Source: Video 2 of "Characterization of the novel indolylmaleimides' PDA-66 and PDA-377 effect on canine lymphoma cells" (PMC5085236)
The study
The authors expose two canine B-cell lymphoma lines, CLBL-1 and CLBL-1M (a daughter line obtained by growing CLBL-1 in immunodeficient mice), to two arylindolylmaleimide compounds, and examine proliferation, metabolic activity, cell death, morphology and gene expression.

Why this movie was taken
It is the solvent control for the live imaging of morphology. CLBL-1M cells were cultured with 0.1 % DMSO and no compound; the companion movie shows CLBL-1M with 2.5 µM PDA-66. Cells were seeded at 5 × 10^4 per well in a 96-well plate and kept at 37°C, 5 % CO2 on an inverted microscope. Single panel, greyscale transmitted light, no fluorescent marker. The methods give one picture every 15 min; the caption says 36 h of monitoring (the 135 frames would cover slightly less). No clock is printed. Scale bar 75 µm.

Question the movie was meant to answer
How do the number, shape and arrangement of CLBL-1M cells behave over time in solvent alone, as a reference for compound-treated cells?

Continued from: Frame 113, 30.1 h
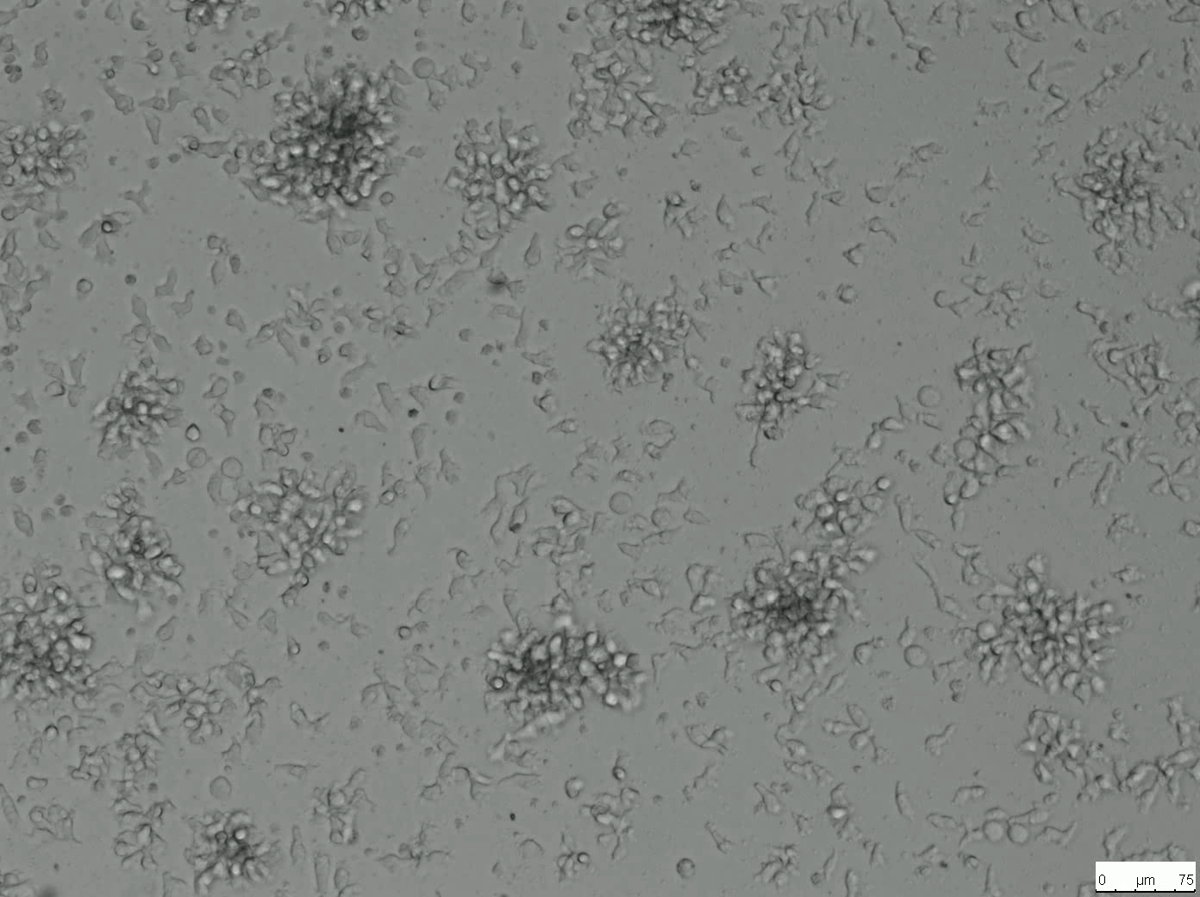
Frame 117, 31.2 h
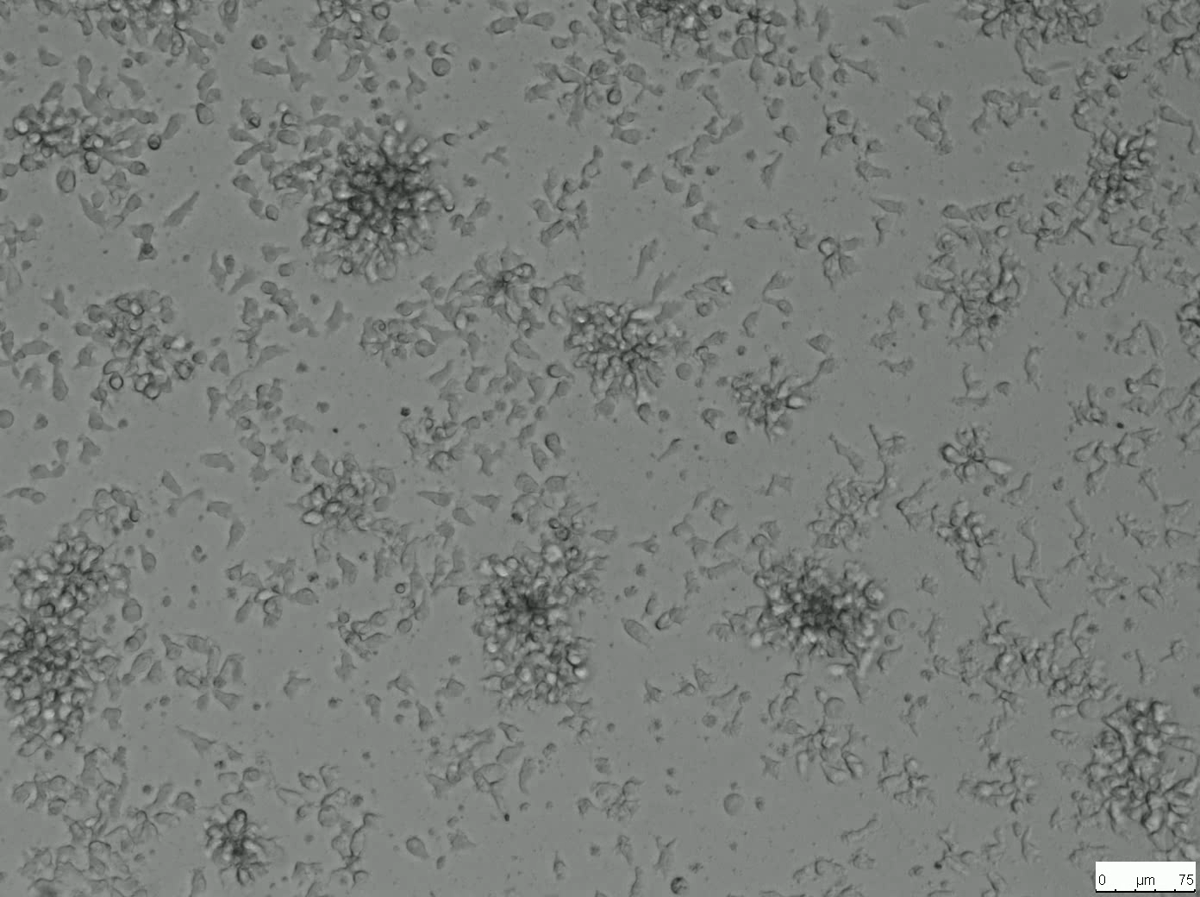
The CLBL-1M cells show the two sides of aggregate cohesion: loosely built groups come apart while large masses hold and merge. The column at right of centre breaks up by 30.4 h, and the rosette right of the upper-left aggregate opens out, leaving by 30.6 h only a small group about 70 µm lower and scattered polarised cells. Weakly held cells probably crawl away as rim traction beats adhesion. The loose cells on the left remain as plentiful as before 30 h, so there is no general dispersal.

Larger masses hold. The left-edge mass and the rosette above it meet by about 30.6 h and form one two-lobed body roughly 165 µm long, not yet rounded. The right-hand lower-centre mass draws in most of its upper group by 30.6 h, extends cells upward again, then tightens. The lower-right rosette travels about 125 µm, leaving loose groups near its former site.

The touching pale spheres are no longer identifiable, so their fate is unknown, but near the top a single sphere of 30.1 h has become two adjacent cells by 30.4 h, probably a division. Solvent still brings no wave of fragmentation.

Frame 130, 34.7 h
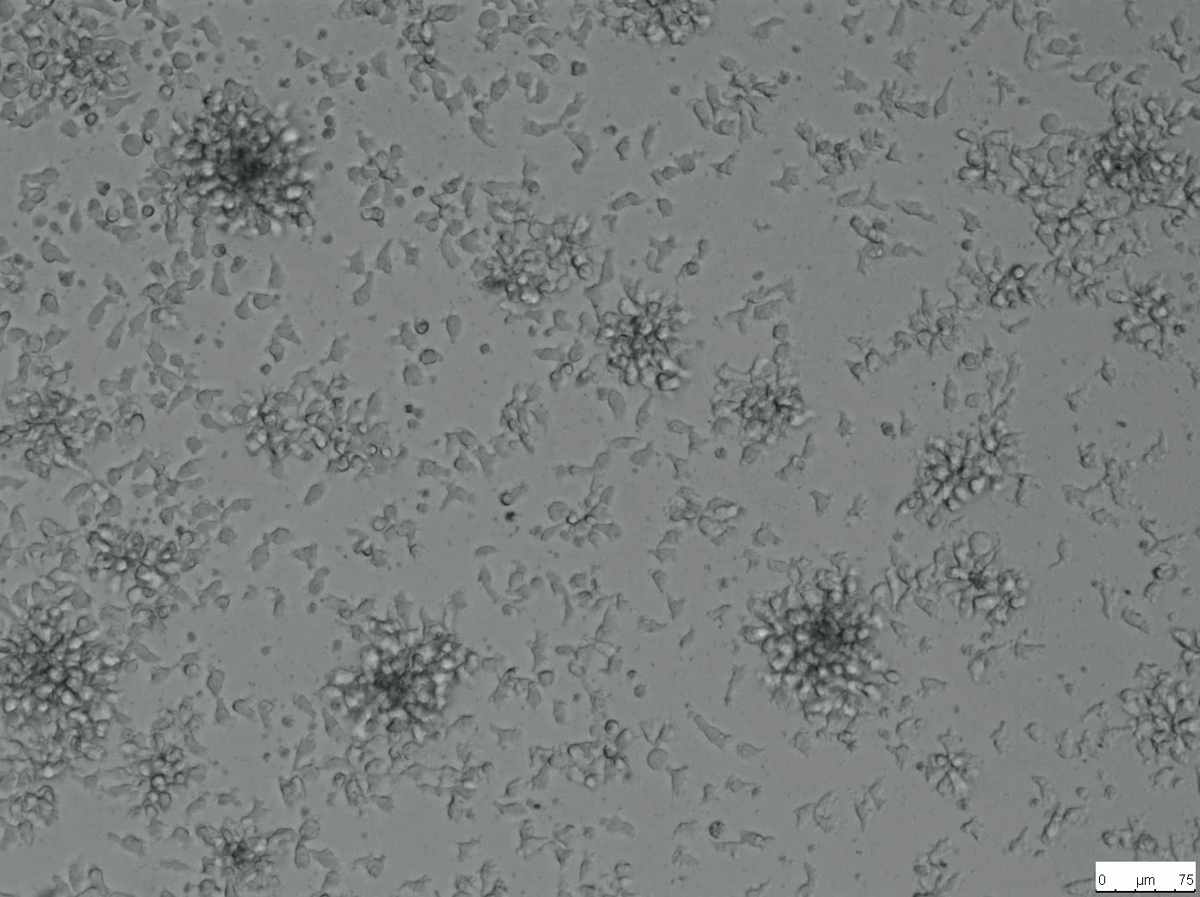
The CLBL-1M aggregates keep fusing and re-rounding, so large cohesive masses persist while smaller ones turn over. The two-lobed left-edge body pulls into one rounded mass by 32.2 h, stretches again at 32.8 h and tightens by 33.6 h. The upper-left aggregate takes in cells on its left, is broad at 34.1 h and compact about 55 µm further left by 34.7 h; rim cells probably grip that group, then contraction hauls the core after them.

The lower-centre masses close to about 150 µm at 33.6 h, then separate to roughly 320 µm, their widest gap lately, so repeated near encounters still produce no lasting bond.

At upper right, a mass enters from above, lines up with the local rosette as a column by 32.2 h and compacts by 33.6 h, then frays into a surrounding sheet. On the right, a loose chain becomes a rosette, while polarised cells gather into a new loose group on the left.

Pale spheres remain few at any moment because rounding is brief, but they keep yielding daughters: pairs replace single spheres at 32.0, 32.5 and 34.4 h. I see no wave of fragmentation in solvent.

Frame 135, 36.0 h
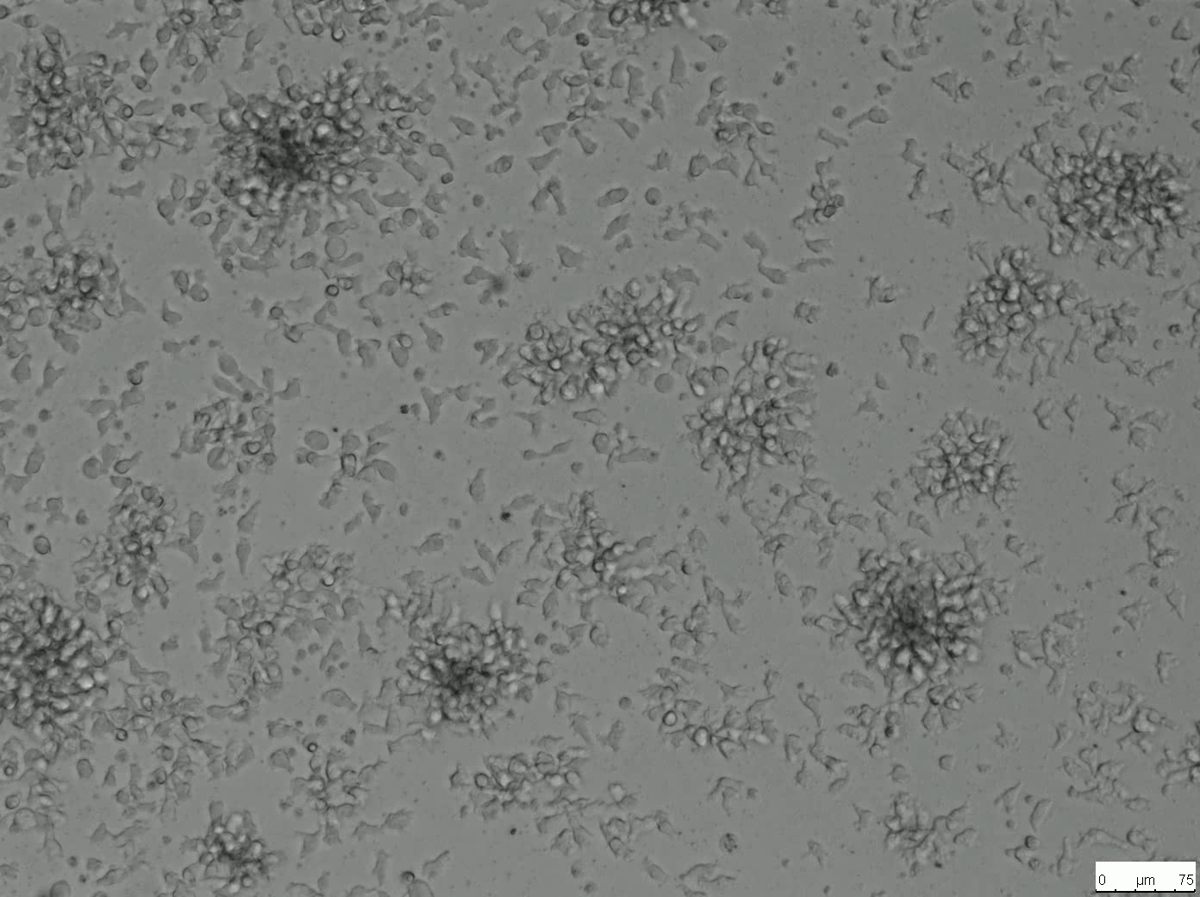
The CLBL-1M cells end the movie still alternating between gathering and letting go. At the centre, three rosettes link into a diagonal chain by 35.2 h; the upper two then form one body roughly 150 µm long, while the third breaks away by 35.7 h and rounds up alongside. Rim cells probably bridge all three, but only contacts that hold allow fusion. At upper right, the frayed sheet sorts into two compact masses, so spreading there was reversible.

The right-hand lower-centre mass reels in its loose neighbour by 35.5 h, whereas the left one extends a strand of cells and then loses it. The upper-left aggregate loosens at its rim and engages cells on its right.

Compared with the sparse start, large multilayered clusters now coexist with many polarised single cells. Cells cover about 1.8 times their starting area, nearly all of the rise coming after about 10 h, and piling means this understates the gain. Together with the divisions seen throughout, that shows sustained growth. Through 36 h, solvent alone leaves motility, adhesion, shape change and division intact, with no wave of fragmentation: the baseline for PDA-66.

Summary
CLBL-1M cells behave as motile, weakly adherent lymphoma cells that crawl, clump and divide in solvent. At 0 h they lie scattered in small clumps, some round and some already polarised. By 4.6 h many have gathered into rosettes with no gain in covered area, so by movement and adhesion. Clusters then coarsen by fusion and recruitment: at 7.0–7.3 h, by about 10 h, at 14–15 h, 20.1–20.7 h, 21.2–22.0 h and 24.7 h. Whole clusters also wander, often reversing within an hour. Cohesion is reversible: small rosettes form and disperse throughout, and large masses fray and shed cells, as at 23.9 h. Loose cells divide throughout: a crawling cell rounds, swells to a smooth sphere 15–17 µm across for roughly 15–60 minutes, then is replaced by two smaller cells that spread and crawl (for example 6.7–7.8, 9.1–10.5, 13.2–13.4 h). By 36.0 h, large multilayered aggregates, one roughly 150 µm long, coexist with abundant polarised single cells. LFA-1/ICAM-1 is a plausible but untested glue; the line carries CD11a, the LFA-1 alpha chain (PMC3386195).

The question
The movie answers this largely. Shape and arrangement are clear: in solvent, CLBL-1M cells remain largely polarised and motile, and go from scattered (0 h) to compact clusters (11.8 h), then larger, multilayered ones (20.7, 28.5 and 36.0 h), with continual exchange of loose cells. Number rises: covered area stays flat to about 10 h, then grows to about 1.8 times the start, doubling at a rate of roughly 30 h. The published doubling time of the line is 26.4 h (PMC3386195); piling, and clusters crossing the field edge, keep this from being a cell count. Small bodies and fragments are present from the start; immobile bodies do not accumulate, although isolated deaths could be missed. In the companion PDA-66 movie, covered area ends about a fifth below its start and immobile bodies pile up from about 8 h. With one field each this is a contrast, not a statistic, and without an untreated well DMSO's own effect cannot be judged.

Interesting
First, fusion needs more than proximity. The lower-centre masses repeatedly approach to about 120–150 µm between centres (22.8–23.4, 25.5, 29.3, 33.6 h) and separate, while looser groups are captured. Rim contact may be limiting; confidence is moderate, since thin contacts could be missed. In another B-cell line on collagen IV, clusters are rosettes of radially oriented cells joined by their tails, and blocking Arp2/3 impairs large clusters more than blocking ROCK1, which mainly delays them (PMC5895587). Test with higher-resolution imaging, Arp2/3 inhibition and LFA-1 or ICAM-1 blockade.

Second, clusters move as units, typically about 1 and at most about 5 µm/min, and reverse independently (10.7–13.2 h). Neighbours 150–250 µm apart share almost no direction, which argues against broad currents and for rim traction, though very local flow remains possible. Test with tracer beads, traction-force imaging, and myosin inhibitors.

Third, many cells stay single while large aggregates persist, cells leave clusters (23.9, 31.2 h), and every division I could resolve is in loose or rim cells. Whether all cells switch, or stable adhesive subpopulations exist, and whether clustered cells divide as often, is hidden by piling. Test by sparse labelling or photoconversion with a nuclear marker, tracking division inside and outside clusters, then sort and re-aggregate both populations.

